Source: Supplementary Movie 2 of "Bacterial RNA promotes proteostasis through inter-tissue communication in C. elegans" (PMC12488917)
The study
The authors rear the nematode C. elegans on different E. coli strains, or mixtures of them, and test how the bacterial diet affects lifespan, brood size, development, movement in old age and protein aggregation in body-wall muscles.

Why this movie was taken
It is one of four movies of wild-type worms of advanced age, one per diet: OP50 (Movie 1), HT115 (this one), a 1:1 OP50:HT115 mixture (Movie 3) and a 1:10 mixture (Movie 4). HT115 is a K-12-derived E. coli strain. Worms are kept on agar plates at 20 °C. In the related motility assay, worms about 16-20 days old were gently touched with an eyebrow hair and scored for movement; whether touching is part of this movie is not stated. Single panel, apparently plain transmitted light, with no fluorescent marker, label, clock or scale bar. The first and last frames show different fields, so the view may be shifted during filming. Frame interval and exact worm age are not given; many frames are repeats.

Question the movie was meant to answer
How, if at all, do old wild-type worms move on the HT115 diet?

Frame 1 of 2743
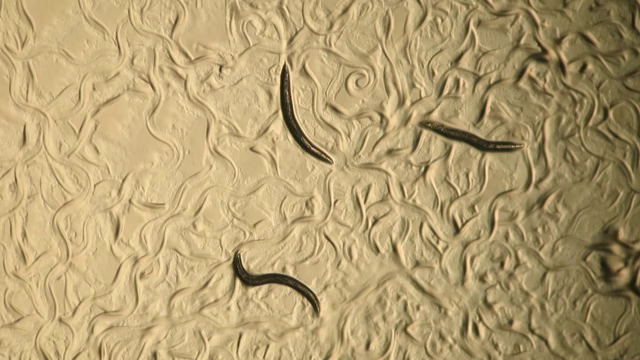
These are old wild-type *C. elegans* on a lawn of HT115, the bacterium that is both their food and the variable under test. A worm crawls by passing bends along its body: cholinergic motor neurons contract body-wall muscle on one side while GABAergic neurons relax the opposite side, and the pressurised body and elastic cuticle turn this into a travelling wave that pushes against the agar. In other studies of ageing worms, motor-neuron output declines first, then muscle sarcomeres deteriorate and proteins aggregate, so movement slows or is lost. The movie asks how much of this neuromuscular output survives on HT115.

Three adults are in view, their bodies dark because the thick, granule-filled gut and other tissues scatter transmitted light. One holds an S-shaped posture with opposing bends, as in a crawling wave; another lies in a single shallow curve, and the third is nearly straight, with only a slight bend. Posture alone cannot separate a pausing worm from a paralysed or dead one. The lawn is densely grooved with sinuous tracks, so worms have crawled here extensively, but the tracks may date from younger days or belong to other animals. Whether these three can still move is undecided until later frames.

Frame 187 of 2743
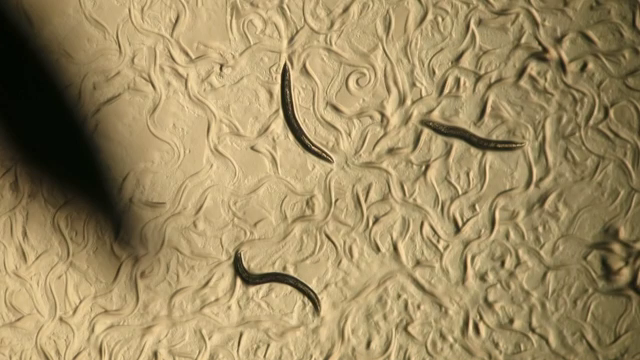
None of the three worms crawls on its own here, but they are not equally inert. The nearly straight worm slowly reshapes itself: its shallow bend creeps along the middle and one end of the body, by about a tenth of its width, while the lawn grooves and its two neighbours stay fixed. That probably reflects weak, slow muscle activity without any touch, and makes death unlikely for this worm, although passive settling cannot be fully excluded.

The S-shaped and singly curved worms hold both posture and place, so the S-shaped worm's opposing bends are not a wave caught in mid-stroke. Their motor circuits may simply be idle, since old worms are known to spend long periods still, or the muscle may be failing. Death is also possible, as pharyngeal pumping is not resolved here. Many frames are repeats, so the true length of this stillness is unknown.

A dark, out-of-focus tool has now come in over the lawn, probably the mount of the eyebrow hair, and no contact with a worm is visible yet. A gentle touch would test what rest conceals: in healthy worms, touch receptor neurons open MEC-4 channels and drive command interneurons that trigger forward or backward crawling.

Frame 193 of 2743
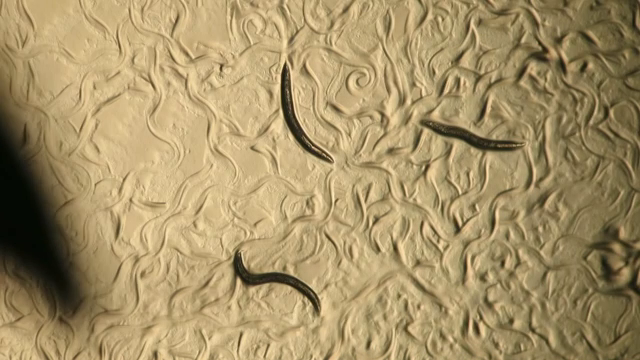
The three worms show no movement over this short stretch, each keeping the same bends and the same place on the lawn, while the out-of-focus tool shifts a short way across the plate without reaching any of them. No touch has yet been delivered, so this stillness is not a failed touch response: the touch receptor neurons have probably had nothing to report, and the command interneurons no reason to start a crawl. The tool's shadow passing over the lawn also draws no visible reaction, but that says little about the worms' motor capacity.

Only six frames separate the two views, too few to catch bending as slow as that of the nearly straight worm. Rest, weakened muscle and death all remain possible for the S-shaped and singly curved worms until one is touched directly.

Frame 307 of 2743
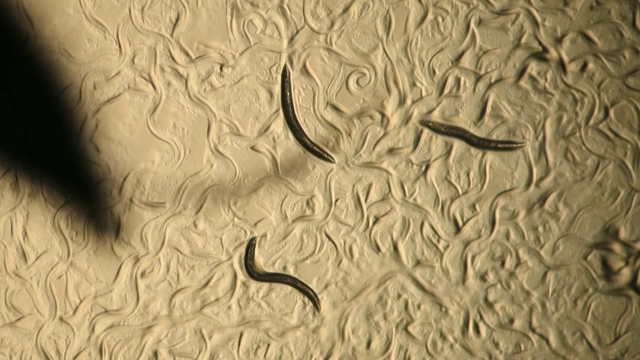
The S-shaped worm is displaced by the first touch but gives no clear response of its own. The fine hair, presumably the eyebrow hair, lies along its more tightly bent end, and that end moves away from the hair by about one body width, opening the hook, while the opposite end stays in place. The movement is confined to the contact. The end springs part of the way back as the hair lifts, and then holds a new posture with no wave following. A push on a limp or resting body, with some elastic recoil from the cuticle, explains this best. A brief local withdrawal, in which touch receptor neurons and command interneurons recruit nearby muscle, cannot be excluded. Whether the touched end is head or tail is unclear.

The hair then touches the singly curved worm near one end and later against its flank toward the other end. The body shifts by only a small fraction of its width and starts no crawl, although both halves of the body should be within reach of touch neurons. A weak contact, lost touch sensing, failing muscle and death all fit.

The nearly straight worm has not been touched, yet its shallow bend continues to change very slowly, so it needs no stimulus to produce this small movement.

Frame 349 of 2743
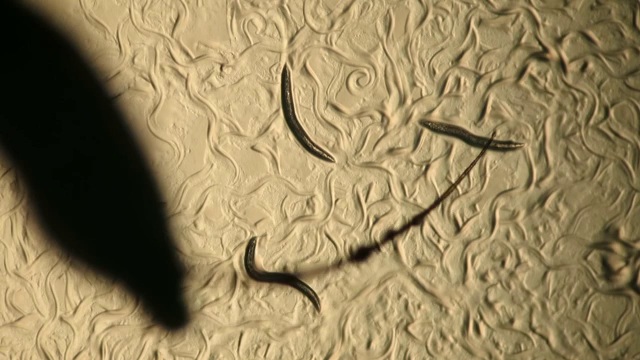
The nearly straight worm, untouched until now, produces no crawl when tested. The hair approaches one end several times and finally lies across the body between a quarter and a third of the way in from that end, with its tip sharp in the same focal plane as the worm, so contact is likely. The touched end shifts only marginally, which the hair's pressure could explain, and there is no reversal or forward crawl.

The half of the body away from the hair does bend a little further after the first contacts, by less than a tenth of its width. This worm was already bending slowly before any touch, so the change may be a very weak response or the same spontaneous activity.

Gentle-touch neurons are known to run along both the front and rear halves of the body, so this contact should fall within reach of one set, whichever end is the head. Signal may be lost at sensation, at the command interneurons or in the muscle.

The S-shaped worm keeps its opened posture and the singly curved worm stays still, so neither shows a delayed crawl after its earlier contact.

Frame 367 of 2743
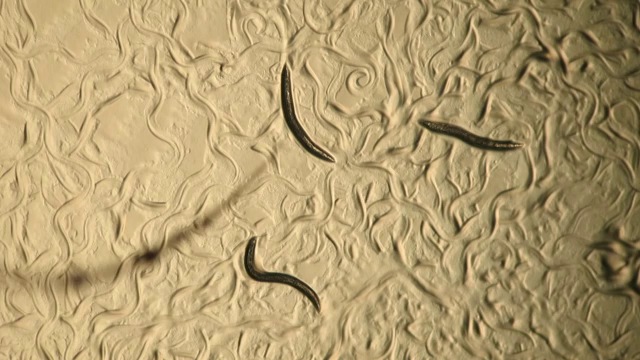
None of the three worms crawls as the hair lifts away, so the touches have not triggered a visible escape. The nearly straight worm keeps its place once the hair is off it, which rules out the hair simply pinning down a worm trying to escape, at least over this short stretch. It also shows no visible recoil, so the light contact probably bent its body very little. The slow bending in its untouched half goes on, too weak to move the body.

In healthy worms, a touch response usually begins within about a second, but the unknown frame timing means a slow response cannot be excluded. The S-shaped worm still holds its opened posture while the hair passes over it out of focus, probably above the body, so this is not a second touch test. For it and the singly curved worm, failed sensation, weak motor drive, failing muscle and death remain possible, and a firmer or repeated touch would be more informative.

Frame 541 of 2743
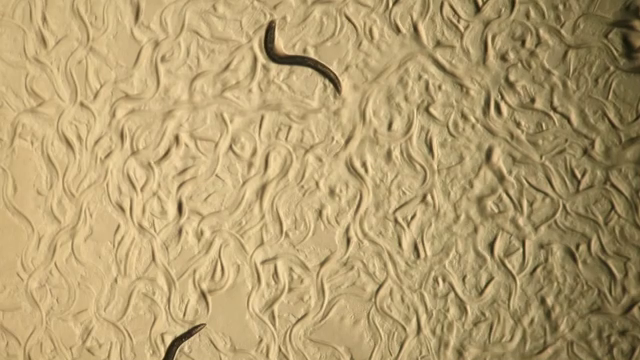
Repeated touches again fail to start a crawl. The hair comes back into focus against the flank of the singly curved worm and then lies across the opened end of the S-shaped worm, and neither changes posture beyond a trace of passive displacement. For these two, a single missed or weak touch is now a poor explanation, and lost sensation, failed motor output or death become more likely.

The S-shaped worm's held posture need not mean its muscles are active, because the water film on agar presses a worm to the surface and could hold even a limp body in shape. Its lack of movement under this second contact makes a passive push the better account of its earlier swing.

The nearly straight worm behaves differently. With no hair on it, the half of its body that was never touched keeps bending slowly, by up to a fifth of its width, and the bend shifts toward that end while the grooves stay fixed. Motor neurons and muscle are probably still working there, but far too weakly to push the body along.

The worms then shift together with their surrounding tracks as the field is moved. One tapered end of another worm enters the view, its ability to move still untested.

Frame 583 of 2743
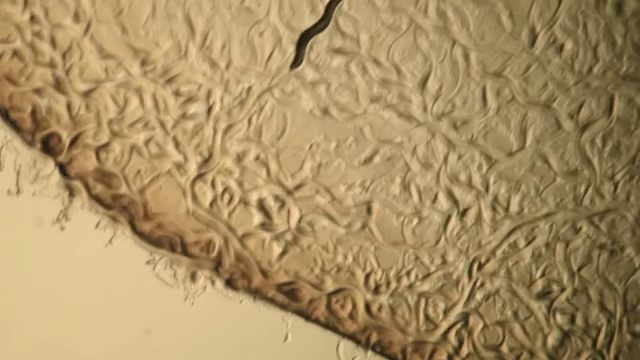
The fourth worm, the one whose tapered end had just entered, is now seen whole, and it also produces no crawl of its own. It holds several shallow alternating bends and moves only in step with the grooves beside it as the field is shifted. Alternating bends are what a crawl would leave behind if the worm stopped, but they do not travel, so they show no ongoing motor drive. No hair touches this worm, so its stillness says nothing yet about whether touch could rouse it.

The view now reaches the lawn edge, where HT115 forms a thick rim, as bacterial lawns commonly do. Grooves run right up to that rim, while the agar just outside carries only short fringes of material, perhaps bacteria growing out or dragged by worms. This worm therefore lies within abundant food, so local food absence is unlikely to explain its inactivity. Rest, decline and death remain possible.

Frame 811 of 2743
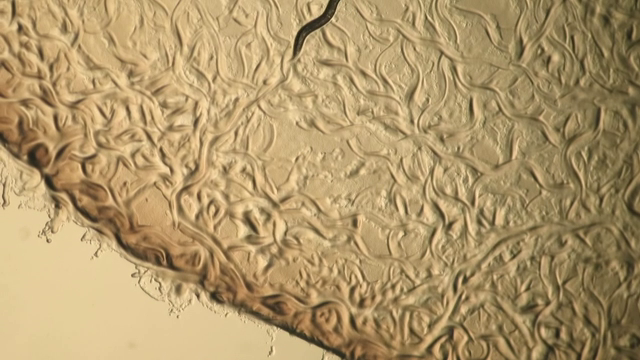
The fourth worm crawls under its own power after touch, the first clear locomotion in this movie. The hair comes in over the lawn rim and its sharp tip meets the worm's visible end. That end first swings sideways while the hair is still close, then pulls away along the body axis by roughly two body widths relative to the grooves. The bends change sides along the body as it goes, leaving a sinuous groove where the end had lain. Because the retreat continues after the hair has gone, and exceeds the field's own shift, neither a push nor plate movement explains it.

Touch receptor neurons have probably driven command interneurons, and enough motor neurons and body-wall muscle still work to pass bends along the body. The movement is slow and short so far, consistent with an intact but weakened circuit. If this end is the head, it is a reversal; if the tail, an advance. Spontaneous movement cannot be fully excluded. Inactivity before touch, at least in this worm, therefore reflected rest rather than death or complete paralysis.

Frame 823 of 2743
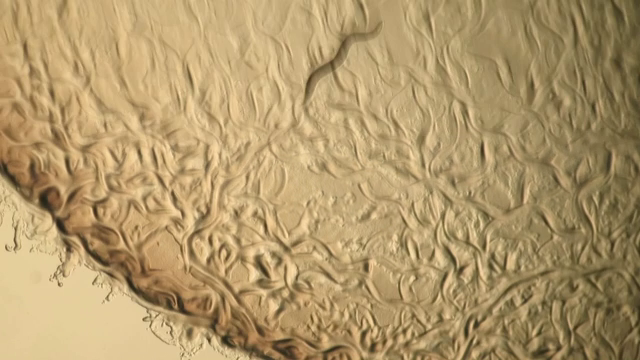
The fourth worm's withdrawal has paused. Between these frames its near end stays beside the same grooves and its bends keep their shape, so the large displacement comes from the field being shifted, not from crawling. The paler, blurred body reflects that shift and is not a change in the tissue.

With nearly the whole body now in view, the worm holds alternating bends along most of its length. Its motor circuit and body-wall muscle have therefore probably formed a crawling-type posture beyond the touched end, but no travelling wave is visible here.

A short retreat followed by a halt fits a touch response that command interneurons start but do not sustain, or muscle that tires quickly. Healthy worms also pause after a touch response, and so few frames, with unknown timing, cannot separate these. Nor does the pause weaken the earlier evidence that this worm can move.

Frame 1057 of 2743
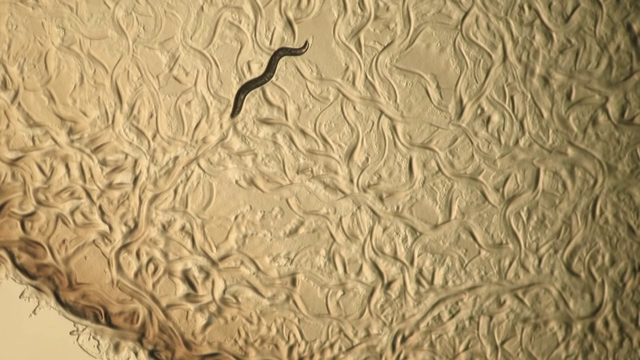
The fourth worm changes direction here, first backing up on its own and then advancing again around a touch. Before the hair returns, its near end slides back toward the rim by almost one body width, the opposite tip draws in by slightly more, and the bends move along the body toward that far tip. The body thus slips back along the path it had just made, so the command circuit still switches direction without a visible new stimulus. The far end then flattens sideways.

The hair reaches the near end several times, where contact is likely. The far tip then curls the other way, the bends begin to move back toward the near end, and that end draws away by up to half a body width. Bending at the end opposite the hair is hard to explain as a push, so this is probably a weak advance made with a slow crawling wave. In crawling worms the bend travels opposite to the direction of movement, and in forward crawling it starts at the head and runs backwards [PMC3391229].

Exploratory swings are typical of a head, so the far end is probably the head, and the earlier retreat was probably forward escape from a tail touch.

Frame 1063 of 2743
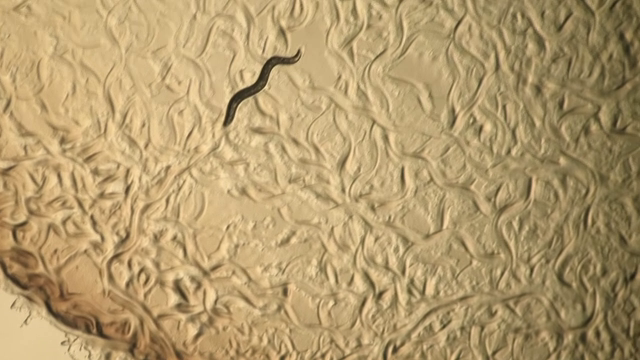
The fourth worm adds no visible crawl in this short interval. Its whole body shifts in step with the neighbouring grooves and the lawn rim, so the displacement comes from the field moving, while its near end stays beside the same groove.

The far tip keeps its new curl and the bends do not move noticeably along the body over these frames. The curl may be held by continuing muscle tone, or simply by the cuticle and the water film after the muscles have relaxed; posture alone cannot separate these.

A wave this slow would hardly advance in six frames, so the apparent halt says little about fatigue, and a continued advance remains possible.

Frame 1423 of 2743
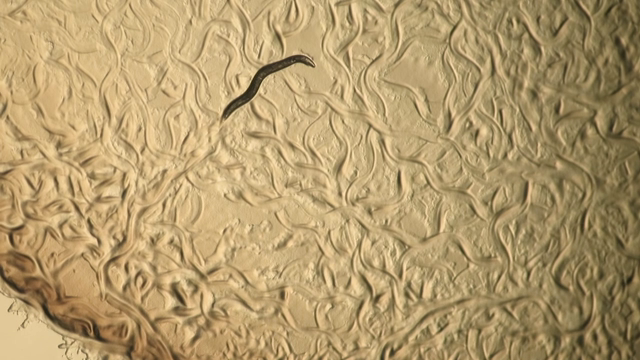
The fourth worm creeps forward, led by the end away from the hair, with movement that begins before the next touch. The leading end opens its curl and reaches outward while the hair is still only a blur approaching, so this start is probably spontaneous or left over from earlier touches. The hair then comes into focus against the opposite, near end, and the worm continues after it leaves. The leading end swings from side to side several times, and the near end follows by about one body width relative to the grooves.

Bends formed near the leading end shift toward the near end along roughly a third of the body, the pattern of a crawling wave with the drive starting at the front. The leading end's swings and its paler tip fit a head, where the pharynx lies ahead of the dark intestine, so this is probably forward crawling. The hair at the tail may have prolonged it.

Command interneurons and motor neurons therefore still sustain a wave, but a slow one with little thrust. Head bending is the livelier part, and spontaneous head searching could contribute to it.

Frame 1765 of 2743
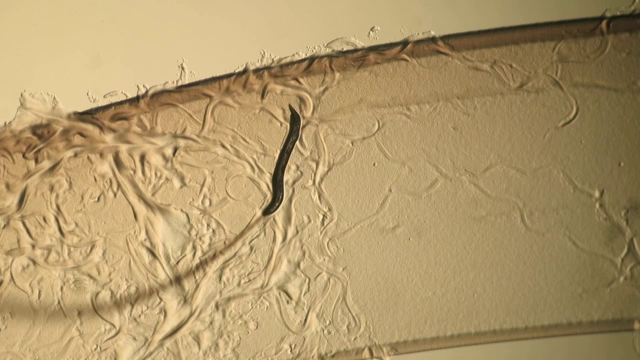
Another worm, a fifth on a different strip of lawn, is also motile. It crawls slowly along its body axis toward the nearby lawn rim, by about two body widths relative to the grooves, with both ends making progress. The movement begins while the hair is only a blur passing over the lawn, so it may be spontaneous, though an unseen touch is possible. The hair then comes into focus against the end farther from the rim, where contact is likely. The worm goes on advancing, with about half of the total progress made after that contact, so touch may sustain the crawl.

Shallow bends form near the rim-facing end and travel steadily toward the rear, opposite to the direction of movement. This is a true crawling wave, so motor neurons and body-wall muscle are still coordinated along the body, but its low amplitude and slow progress suggest weak drive. The rear end finishes in a fine spike at first, as a tail does, so this is probably forward crawling with the head toward the rim.

The smoother lawn beside this worm carries few tracks, so worms have probably crawled there less, even though it appears to hold food.

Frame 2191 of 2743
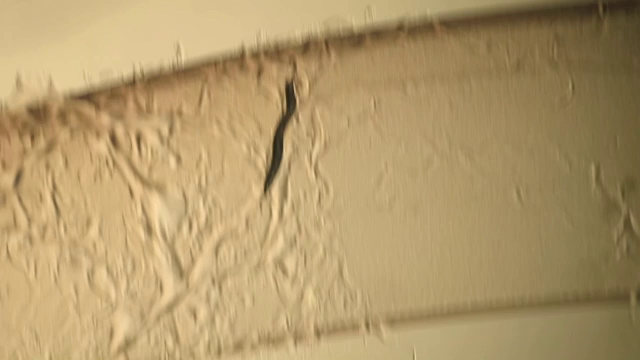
The fifth worm can both advance and back up, so its motor circuit still switches direction. After the hair leaves, the rear hook relaxes and the worm creeps on toward the rim. Its rim-facing end gains about two body widths relative to the grooves and its rear a little over one, while bends continue to pass from the rim-facing end to the rear. The travel of the bends then turns round. They move toward the rim while the rear slides back by one and a half to two body widths and the rim-facing end withdraws by about as much. No hair is in view during this turnaround, so it is probably self-generated or triggered by the thick rim, though a brief unseen touch is possible.

Control has probably passed between the command interneurons that drive opposite crawling directions. Body-wall muscle delivers slow, low-amplitude thrust both ways, and the two phases look like forward crawling followed by reversal. The backing ends in a halt, with the worm lying along its own groove. The last displacement is shared with the rim and grooves, so it comes from moving the field.

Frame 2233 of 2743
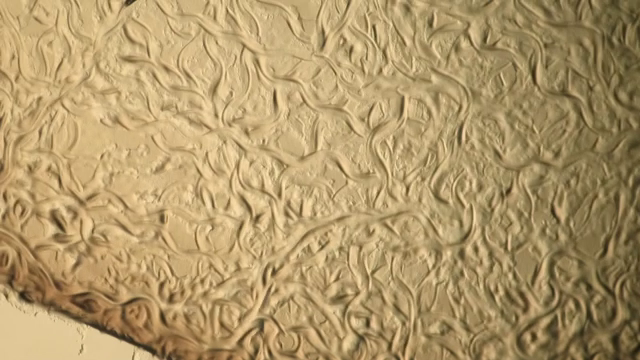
The fourth worm has crawled farther while out of view than at any time while watched. The view leaves the fifth worm, crosses bare agar and returns to the first lawn, recognisable by its spiral groove. There the fourth worm now lies about half a body length from where it was left, displaced in the direction of its probable head, and holds several alternating bends. No hair is seen here, so part of this crawl was probably spontaneous, though an unseen touch or the last touch may have started it.

The other worms on this lawn contrast with it. The singly curved worm lies beside exactly the same grooves in the same curve as after its touches, with the nearly straight worm still next to it and the S-shaped worm still nearby. The singly curved worm has thus made no net movement over the whole time away, which makes ordinary brief rest less likely and death or paralysis more likely.

The lawn is covered in sinuous grooves, some looping tightly along its thick rim. Such tracks form as a bending body ploughs through bacteria, so worms have crawled widely here. They accumulate over an unknown time, so they record past locomotion, not present ability.

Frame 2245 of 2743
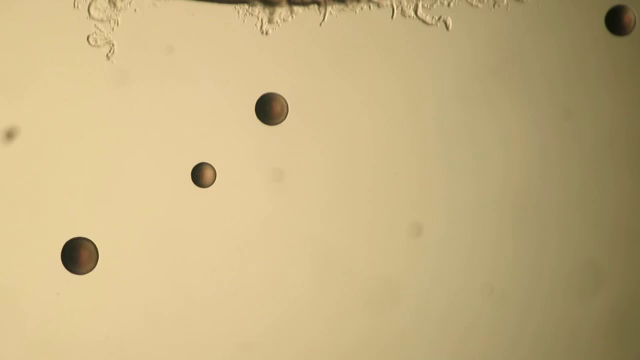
No worm is tested over this interval: the view leaves the grooved HT115 patch, crosses its thick rim and reaches bare agar with no worm on it, so it adds nothing about ageing motility.

The round, sharp-edged bodies on this agar are probably small satellite colonies, each grown from one or a few bacteria that were splashed or carried off the lawn. Their dense, domed shape would scatter transmitted light as the thick rim does. Contaminants or air bubbles in the agar are possible, but worm eggs are unlikely because they are oval, not circular. The colonies' smooth outlines suggest that worms have not ploughed through them.

Short, winding fringes run out from the rim but soon end, fitting bacteria dragged out or spreading locally. No continuous bacterial trail crosses the open agar here, though a worm carrying few bacteria could leave none visible.

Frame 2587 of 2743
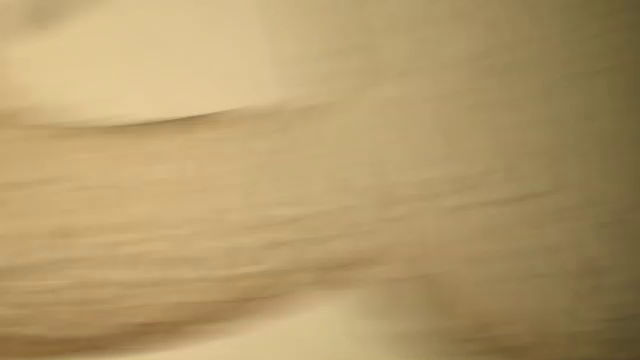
All five worms are seen again while the plate is moved and turned, and they fall into two groups. The fourth worm has advanced by about one more body width since the last pass and has swung its head to the other side. The fifth, still beside the rim, has thrown its rim-facing end into a strong sideways bend that it did not hold when last seen. It then creeps slightly farther toward the rim before it is passed again. These two are therefore active with no touch in view, although the passing shadow of the tool or plate movement could have stimulated them.

The S-shaped and singly curved worms superimpose on their earlier outlines and the same grooves, and the nearly straight worm keeps its place. A worm that keeps the same bends through touch, plate movement and a long wait is probably paralysed or dead, but a very long rest cannot be excluded. The nearly straight worm bent slowly earlier, so it is probably alive but unable to crawl.

Worms this close together share the same lawn and food, so the difference between them probably reflects unequal ageing of individuals. One stretch without worms is crossed by separate, regularly sinuous grooves, a record of past crawling by unknown animals.

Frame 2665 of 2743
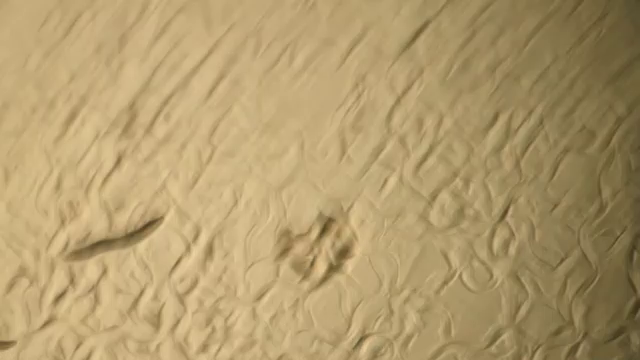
The nearly straight worm and part of the singly curved worm come back into view, and neither has moved from its place. The plate has been turned, but the spiral groove, the crumpled patch of lawn and the grooves around them are the same ones seen at the start. The two worms lie just where they were after being touched. While the plate is nearly steady, neither changes its bend and both shift only with the grooves.

No hair is seen, so this is not a new touch test, but it lengthens the record of failed locomotion for both. The nearly straight worm's earlier slow bending suggests that some motor drive or muscle function survives without producing thrust. The singly curved worm has never shown movement of its own, and death is a real possibility. The fourth worm, passed shortly before, keeps the place and posture of its previous view, so it too has paused for now.

The tight spiral groove was probably left by a worm that once curled strongly. The crumpled patch is more likely bacteria bunched up when a worm was picked off, or by drying, than by these weak movements, but its origin is a guess.

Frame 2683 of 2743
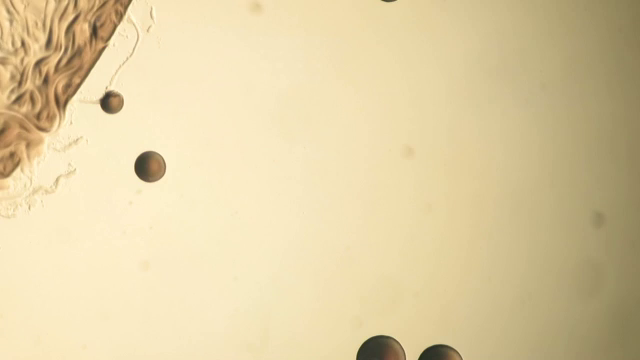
No worm is tested over this interval: the nearly straight and singly curved worms are left behind without another touch, so the earlier failed touches remain the last word on them. The image then goes dark and reopens at an HT115 rim beside open agar with no worm on it. The plate may have been changed or its edge crossed, so any worms seen next may not share this lawn.

A thin, curved trail now joins the smallest round body near the rim, which strengthens the reading that these are satellite colonies. A worm leaving the lawn probably carried live HT115 on its cuticle or in its gut and seeded the colony along its path, although bacterial spread along a wet scratch is possible. The colonies are larger farther from the lawn. The dense lawn may draw nutrients from the agar and so limit nearby growth, but later seeding would also give smaller colonies. Grooves crowd up to the rim, recording past crawling, not present strength.

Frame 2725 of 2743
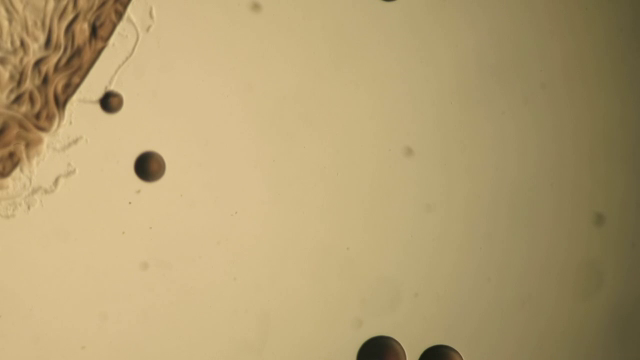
No worm is in view and the bacteria do not visibly change, so this interval adds nothing about ageing movement. The grooved HT115 rim, its short fringes and the probable satellite colonies all keep their outlines and positions. Bacterial growth normally takes hours to show at this scale, so a static lawn is expected here. The dimming is the camera settling after the dark gap, not bacteria becoming denser. Small specks sharpen as the colony edges soften, so they lie at another depth and are probably debris in the agar or on the dish, not new colonies.

With the movie almost over, the evidence for motility rests on five worms. The fourth and fifth crawled slowly in both directions, partly after likely touch and partly with no touch in view. The nearly straight worm bent slowly without crawling. The S-shaped and singly curved worms never moved on their own. HT115-fed old worms can therefore still move, but weakly and unevenly; this movie alone cannot assign that to diet rather than age.

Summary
A worm crawls when motor neurons drive body-wall muscle in alternating bends that travel along the body and push against the agar, and touch neurons can trigger this through command interneurons. Times are frame numbers, because the frame interval is unknown.

Five worms are followed. The S-shaped and singly curved worms showed no movement of their own (1-541). The S-shaped worm's end was displaced only while the hair lay on it (about 236-246), and a second round of touches (371-391) had no effect. The nearly straight worm bent slowly by a tenth to a fifth of its width, beginning before it was touched, but did not crawl. A fourth worm was still until touched at about 646, then retreated two body widths, continuing after the hair had gone. It backed up almost one width untouched (831-1001), then crept forward with its probable head swinging (1001-1423). A fifth worm crawled toward the lawn rim with bends travelling from its front to its rear (1546-2070), then reversed by about two widths (2081-2160).

The view later returned to the same animals (2206-2656). The fourth had moved half a body length while unwatched and then one more width, and the fifth had re-bent its front end. The S-shaped and singly curved worms lay exactly where they had been, and the nearly straight worm had kept its place. The movie ended without worms (2683-2743).

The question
Partly answered. On HT115, some old worms still move, but slowly and unevenly. Two of the five crawled forward and backward with slow travelling waves, partly after likely touch and partly with no touch in view. One made only tiny bending movements. Two never responded to touch with movement of their own and kept their place to the end, so they were probably paralysed or dead, although very long rest cannot be excluded. No worm crawled vigorously.

The sample is small, touches were not standardised, and exact age and frame timing are missing, so speed cannot be measured. Two crawlers in five is not a reliable motile fraction, since the worms may have been chosen for filming. Without the other diets or young worms, this movie cannot tell whether HT115 caused the weakness.

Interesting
First, worms close together on one lawn differed sharply: the fourth crawled while the S-shaped and singly curved ones never did (1-2656). I am confident of the difference. It probably reflects unequal ageing of individuals, but death of the still worms would also explain it. Checking pharyngeal pumping and following identified worms daily would test it.

Second, the fourth and fifth worms kept the pattern of crawling, with travelling bends and changes of direction (831-1423, 1546-2160), while thrust was small. Coordination may outlast force, as failing muscle would predict, or the drive may simply be low. I am fairly sure of the waves and unsure of the cause. Calcium imaging of motor neurons and muscle in the same old worms would test it.

Third, round bodies outside the rim, one joined to a thin trail (2683-2725), are probably colonies seeded by worms leaving the lawn. I am fairly sure they are colonies and less sure of the route. Labelled HT115, plates without worms and time-lapse would test it.

